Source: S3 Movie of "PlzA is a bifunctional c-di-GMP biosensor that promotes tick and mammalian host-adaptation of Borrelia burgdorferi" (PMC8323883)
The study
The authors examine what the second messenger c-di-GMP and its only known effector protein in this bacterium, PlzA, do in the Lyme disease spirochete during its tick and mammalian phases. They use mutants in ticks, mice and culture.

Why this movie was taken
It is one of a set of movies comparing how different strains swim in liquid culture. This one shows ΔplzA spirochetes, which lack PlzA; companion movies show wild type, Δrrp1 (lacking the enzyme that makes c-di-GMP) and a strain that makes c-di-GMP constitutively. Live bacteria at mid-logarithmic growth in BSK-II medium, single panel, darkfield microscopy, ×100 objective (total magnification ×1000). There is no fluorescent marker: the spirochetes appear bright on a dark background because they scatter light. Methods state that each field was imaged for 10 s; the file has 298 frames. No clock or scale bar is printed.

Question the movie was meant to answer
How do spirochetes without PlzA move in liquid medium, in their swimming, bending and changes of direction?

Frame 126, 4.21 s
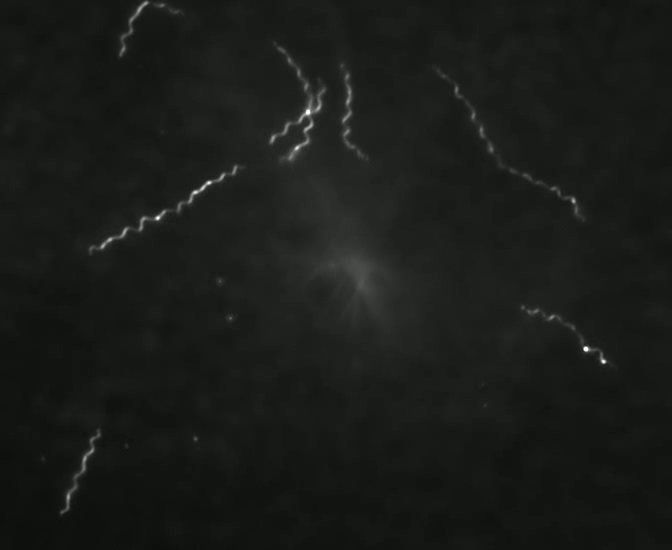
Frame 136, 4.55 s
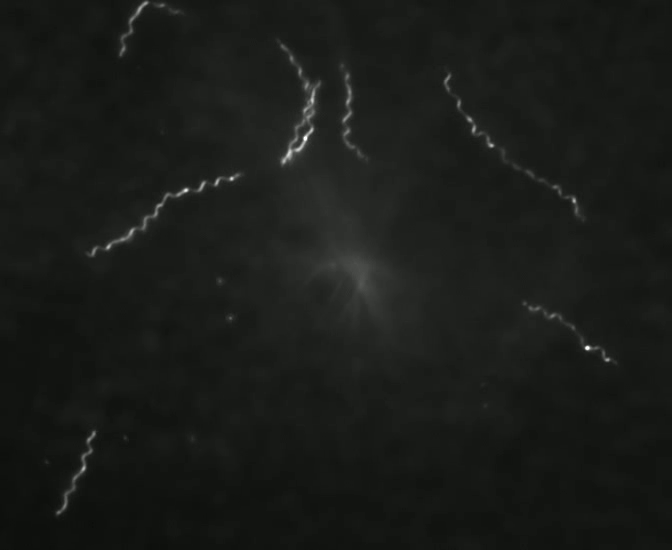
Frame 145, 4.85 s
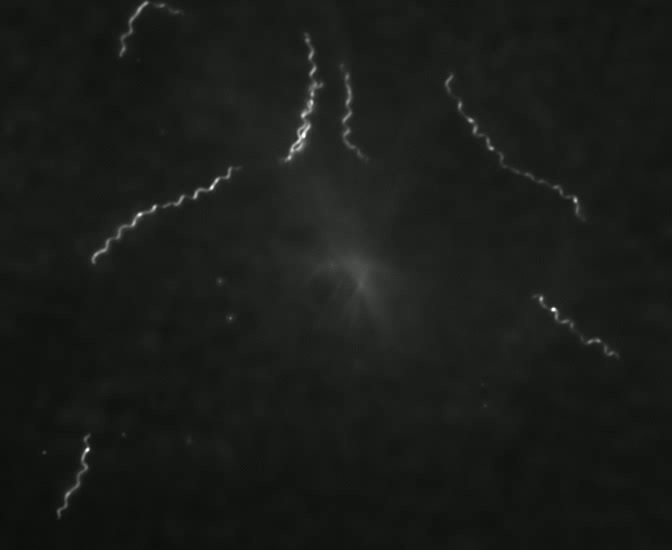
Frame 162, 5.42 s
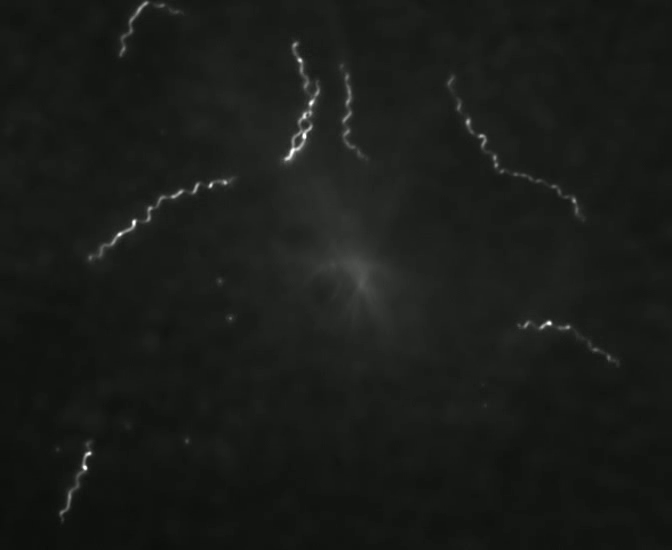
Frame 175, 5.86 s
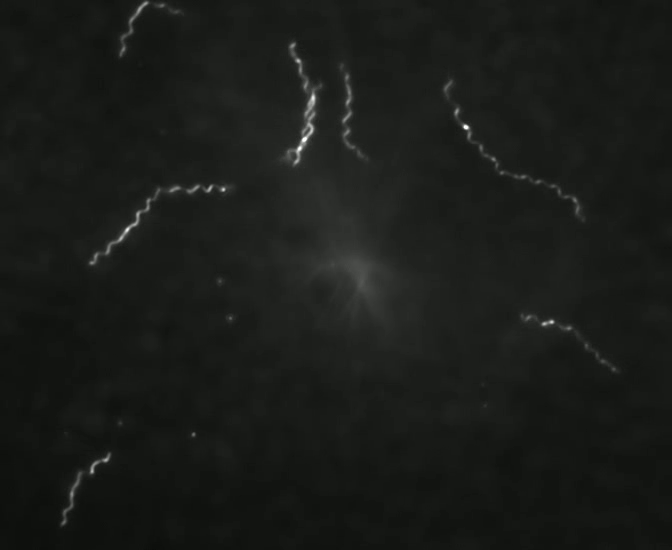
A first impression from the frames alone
The long ΔplzA cell does gain ground: it shifts about a tenth of its length along its axis while flexing. Seen: comparing its two straight shapes (about 4.2 and 9.06 s), both tips lie farther toward the end away from the crossed pair, by roughly 7-10% of body length. Most of the shift of the leading tip falls between about 6.4 and 8.9 s, while the cell passes through S-shapes of opposite sense. Two immobile specks beside it keep their positions, so stage drift is unlikely. This corrects the notes and summary, which gave this cell no net travel. Inference: alternating flexes may ratchet the cell forward in small steps, instead of flexing being purely non-translational.

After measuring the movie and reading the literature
A flexing Lyme spirochete creeps slightly; no ratchet shown
One long Lyme disease bacterium, after its bent middle unlocked, shifted about 8% of its length in five seconds while flexing, but the creep paused and reversed, was within what undirected wandering could give, and was not shown to be driven by its bends.

Limits first: this is one cell in one movie. What held it, what moved it and whether the wander is thermal are untested, and the tests for wave thrust and for a bend ratchet came out null.

Lyme spirochetes swim by sending waves along the body, driven by flagella at both ends. When the ends oppose each other the cell flexes instead. Does one long, flexing ΔplzA cell still gain ground, and do its bends ratchet it forward?

The shift is real. Between about 4.2 and 9 s the traced midpoint moves 13.2 px along the axis, 7.7% of the body; tips and centroid agree at five of six thresholds. Specks, static cells and glow stay within about 0.6 px, so camera drift is unlikely.

Three amendments. The midpoint did not move axially for about 4 s while the kinked half's waves were frozen until about 3.5 s; a hold there is inferred. Most of the gain came before 6.4 s (9.6 px), not in the later S-shape period (4.5 px). The cell also slipped sideways two thirds as far.

The ratchet is not supported, but not fully excluded. Displacement does not follow shape flips (r -0.06, p 0.29), and for shape cycles and shape speed the correlation has the wrong sign. A planted ratchet is found in 88% of trials by the shape-cycle test but in only about 40% by the other two, so a per-flip ratchet could be missed.

Undirected wander is enough in size: the shift is 1.3-1.6 SD of the cell's own random walk in seven of eight estimates, and 1.9 SD in the eighth. Against this, two other bending cells in the movie shift only 0-1%.

Waves ran outward in both halves, more on the right, which could push the cell left. An apparently strong link between waves and motion was an artefact of the reference frame and vanished when corrected. Free particles show no shared axial flow, though all three share the cell's sideways sense.

Shifts of at least 7% occur in 2 of 5 cells here and 7 of 10 in the wild-type, Δrrp1 and cDGC movies, swimmers included, so nothing here is particular to ΔplzA. The paper calls ΔplzA and wild-type swimming indistinguishable; I found no displacement plot. Reviews describe flexing as non-directional and note a Brownian contribution in spirochetes.

Conclusion: a confirmed small creep in one cell, cause undecided, with no evidence for a ratchet.

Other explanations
1. Flex ratchet (first reader), about 12%. For: net shift during flexing; 53% of the displacement falls in the 45% of time near shape flips. Against: three tests all negative: flips r -0.06, p 0.29; signed shape-cycle area r +0.27, the wrong sign; shape speed r +0.08, wrong sign. Positive control (a planted ratchet carrying the whole shift): detected in 88% of trials for area, but only 41% for flips and 39% for shape speed. So a shape-cycle ratchet carrying the whole shift is made unlikely; a per-flip ratchet is not excluded with seven flips. Shape regressions explain 5-10%.
2. Slow swimming by unequal wave thrust as sole cause, about 20%. For: unequal outward waves, right sense. Against: no block correlation.
3. Stage drift, under 2%. Specks, static cells and glow fixed.
4. Fluid drift along the axis, about 10%. Three of three free particles differ from the cell's -13 px axially (-3.3, +5.4, +31.7), but all three share its sideways sense (-15 to -30 px against -8.9), so sideways slip may partly be drift. They are in another part of the field.
5. Tip tilt, focus or contour change, under 5%. Both tips, midpoint and centroid shift together.
6. Elastic release of a stuck kink as the main cause, about 5%. Release at about 3.5-3.8 s precedes travel, but the midpoint is unmoved at 4.2 s.
Rivals overlap (2 is part of the best reading), so these do not sum to one.

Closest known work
Nearest: PMC5318424 (passages read): flexing is the non-directional mode, both flagellar bundles turning the same way. Same behaviour; it does not measure residual creep. What is left as new is only the measured size of the creep in one flexing cell.
PMC4013479 (passages read): run-flex/pause-reverse swimming, plzA mutant's pattern indistinguishable from wild type. Same mutant gene and behaviour; no displacement of one flexing cell.
PMC7225975 (passages read): same two-ended mechanical model; says passive Brownian motion adds to spirochete exploration, from Leptospira work. Different genus.
PMC13712777 (passages read): ΔflhG cells undulate with about 0 µm/s speed. Undulation without travel, another mutant.
PMC2237901 (passages read): back-and-forth motion while tethered to a platelet; a held cell, much faster.
PMC7921401 (passages read): adhesive wriggling and lunging states; bears on the inferred hold.
PMC3088147 (Pitzer 2011, plzA motility): not in the open collection, not read.

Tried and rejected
- A first correlation of wave travel with body velocity looked strong (r -0.73 to -0.82). It was built in: waves were measured relative to the midpoint, so midpoint error enters both with opposite sign. In the lab frame it vanishes.
- Third free particle: first track had a wrong seed and locked on nothing; reseeded.
- Flip and shape-speed ratchet tests have only about 40% power; their nulls are not counted as disproof.
- Automated tracking in S2 merged the bottom two cells at frame 229 and lost others, so those values are rough; botL in the main movie touches the frame edge.
- Calling the wander thermal: dropped, since active motion cannot be separated.
- No conversion to micrometres: there is no scale bar.

